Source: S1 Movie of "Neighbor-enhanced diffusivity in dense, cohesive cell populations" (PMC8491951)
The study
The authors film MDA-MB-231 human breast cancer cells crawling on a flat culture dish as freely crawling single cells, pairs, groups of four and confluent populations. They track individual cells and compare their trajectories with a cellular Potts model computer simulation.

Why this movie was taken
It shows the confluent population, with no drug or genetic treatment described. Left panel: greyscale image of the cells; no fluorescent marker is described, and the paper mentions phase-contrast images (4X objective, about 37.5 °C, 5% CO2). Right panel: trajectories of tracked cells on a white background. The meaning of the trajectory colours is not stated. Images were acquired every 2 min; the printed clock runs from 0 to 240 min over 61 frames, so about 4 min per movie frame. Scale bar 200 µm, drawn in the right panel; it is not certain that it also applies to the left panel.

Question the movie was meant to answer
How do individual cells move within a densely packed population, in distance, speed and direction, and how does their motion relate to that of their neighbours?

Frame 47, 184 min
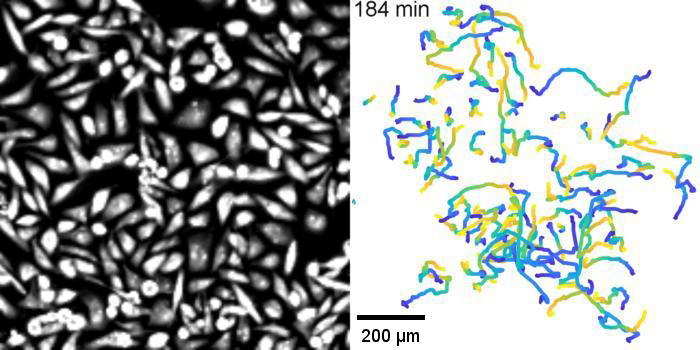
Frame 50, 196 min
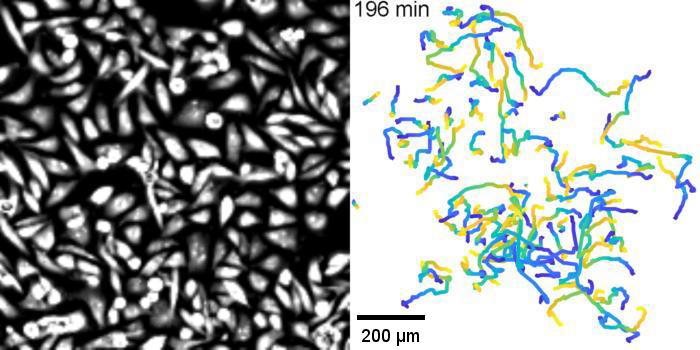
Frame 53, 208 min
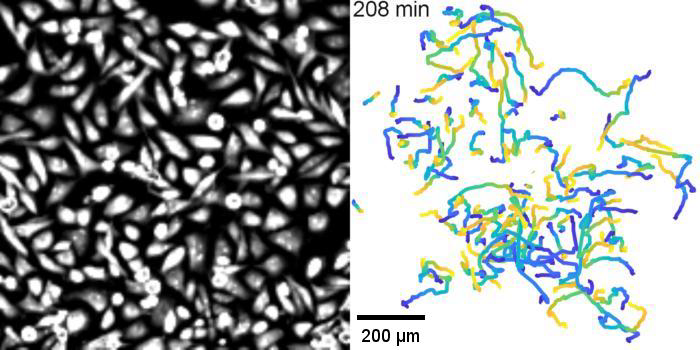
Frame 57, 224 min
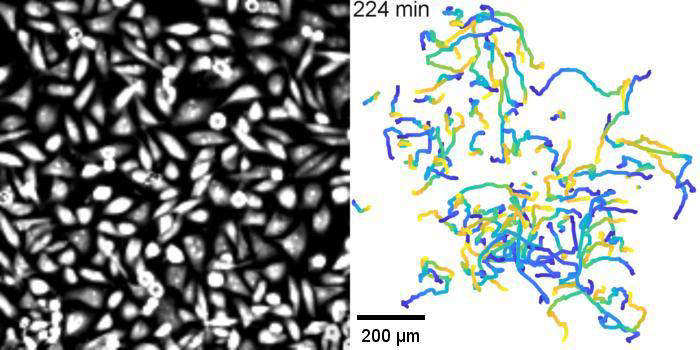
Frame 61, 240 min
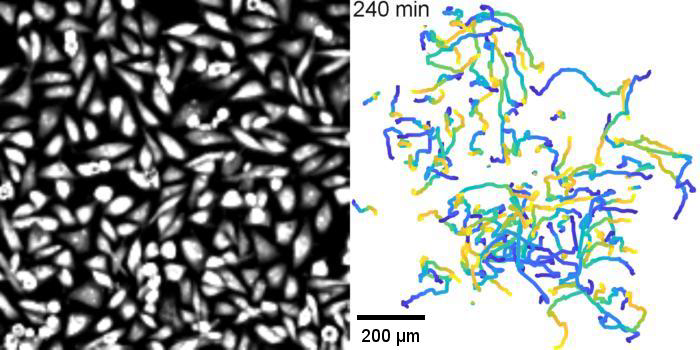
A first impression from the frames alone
Spindles radiate from a persistent ragged, dark-centred body. From about 192 min thin spindles point toward a ragged body with a dark centre, and a similar body is still there at 240 min after many neighbours have changed shape. It does not respread or divide cleanly. It could be a dying cell, with neighbours extending toward it to engulf it or pulling on it. In epithelia neighbours reorganise around apoptotic cells, but such a response in weakly adhesive mesenchymal-like cells would be worth knowing. Loose cells lying over spindles could look the same.

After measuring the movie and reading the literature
A brief cell star around a ragged patch
In a crowded sheet of breast cancer cells, a few thin cells pointed at one ragged, dark-centred patch, but this was seen at one of ten testable patches and about one in 27 random places scores as well, so chance packing remains the likelier reading.

What cannot be tested comes first. There is no death marker, engulfment is not resolved at 4X, and the three other movies opened hold too few cells. Everything below concerns one body.

The body is real in the pixels. From 192 to 240 min a pitted, dark-centred patch appears in all 13 frames within about 8 pixels of one place while cells around it change shape. Drift and repeated frames are excluded. A dark-centred round cell was at this site at 148 min and a ragged object from about 160 min, but the object looks solid and round at 172–176 min, so I cannot prove it is one cell. The pits darken toward background and are finally bounded by two flanking cells. It may be dying-cell material or partly a gap. Dark centres alone say little, since some such cells divide.

The radial pattern gives mixed results. By pixels it is in the top 1–2% at frames 49–50, then falls to zero by frame 60; about 13 or 14 places per frame match its best score, and 8% of fixed points match its average. Segmented cell axes are more favourable: all 11 testable frames are positive, 4 of 11 in the top 5.2%, and only 3.6–3.8% of random points match the sustained mean. That speaks against my reading. But each frame has 3–6 cells, frames are not independent, and the site was chosen because it looked radial; a roughly 1-in-27 score is not rare among the many places in one field.

Other ragged bodies do not repeat it: none of 9 testable tracks reaches its score, five being slightly positive and four negative. This control is weak, with 1–5 testable frames each and no knowledge that those bodies are dying. Another dark-centred body, judged by eye, is hugged tangentially by arched cells.

I conclude that a persistent patch sits in a crowded knot where elongated cells formed a star, more likely by chance than in response to death. The cause is untested, and a local anchor or a response remains possible. Fig 1, the text searches and three supplements do not report it. The nearest work opened shows embryonic epithelium clearing apoptotic cells with cups and arms; the same in weakly cohesive cancer cells would be new, but is not shown here. Annexin V or a caspase reporter over many bodies, at higher magnification, would decide it.

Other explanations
1. Neighbours respond to a dying cell, by protrusion, pulling or engulfment (about 15%). For: sustained axis score; two cells flank the patch in a U at frames 58–61. Against: 4 of 9 other testable ragged tracks are negative and none matches, though these bodies are not known to be dying and have few testable frames. Another dark-centred body is hugged by arched cells at frames 8–18 (by eye, 1 body), which is tangential, not radial.
2. Local crowding or adhesion to a shared anchor such as a cell clump or surface debris aligns the cells without any death response (about 25%). For: the patch stays put and sits in a long-lived crowded knot. Against: no direct test.
On the identity of the patch, separately: (a) gaps and phase-contrast edges where cells meet (about 25%). For: pit minima fall from 118 at frame 49 to 35–84 at 50–61, toward background (30th percentile 11, median 51), and by 58 the dark region is bounded by flanking cells. Against: pits stay at one place for 48 min. (b) Mitotic cell (low): dark-centred spheres are common and some divide, but no clean daughters appear. (c) Cell-in-cell: not resolvable at 4X.

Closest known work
Nearest opened: PMC13522565, zebrafish embryo epithelium clears labelled apoptotic cells with phagocytic cups and 'epithelial arms', using E-cadherin/catenins. Same: ordinary neighbours act on dying cells. Differs: epithelium in vivo, labelled death, resolved protrusions. What would be left as new is the same in a weakly cohesive cancer line, which this movie does not show.
PMC8085119 (opened): mouse blastocyst cells engulf apoptotic neighbours; it lists epithelial cells and fibroblasts as non-professional phagocytes. Differs: labelled embryos.
PMC12528690 (opened): apoptotic adherent cells retract and leave substrate-bound remnants that neighbouring phagocytes clear. Same: material staying at a site. No aster in the passages read.
PMC11308913 (opened): radial ERK waves round apoptotic MCF10A cells; signalling, not cell axes.
PMC10563152 (opened): phase-contrast detection of apoptotic bodies; circular blobs appear both before and after their release.
PMC5505699 (opened; term search had no match): mitotic entosis, from its abstract.
Seven searches, not exhaustive, returned no aster of MDA-MB-231 cells round a dying cell.

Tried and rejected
Drift and repeated frames: excluded. First axes run counted untestable points as failures, giving falsely small tails; replaced by checks. Onset at 192 min: the ragged object is at the site earlier, continuity not secure. The pixel score is biased negative at round bodies, so cell axes were added, with a synthetic positive control. The ragged-texture detector finds the body only intermittently (43–49; 43–54 in a check with slightly different linking), so positions were read by eye. 'Artefact' in my first draft was wrong: the patch and cells are real; what is not established is a radial arrangement beyond chance. My first draft also miscounted the ordinary axis frames (seven, not six).

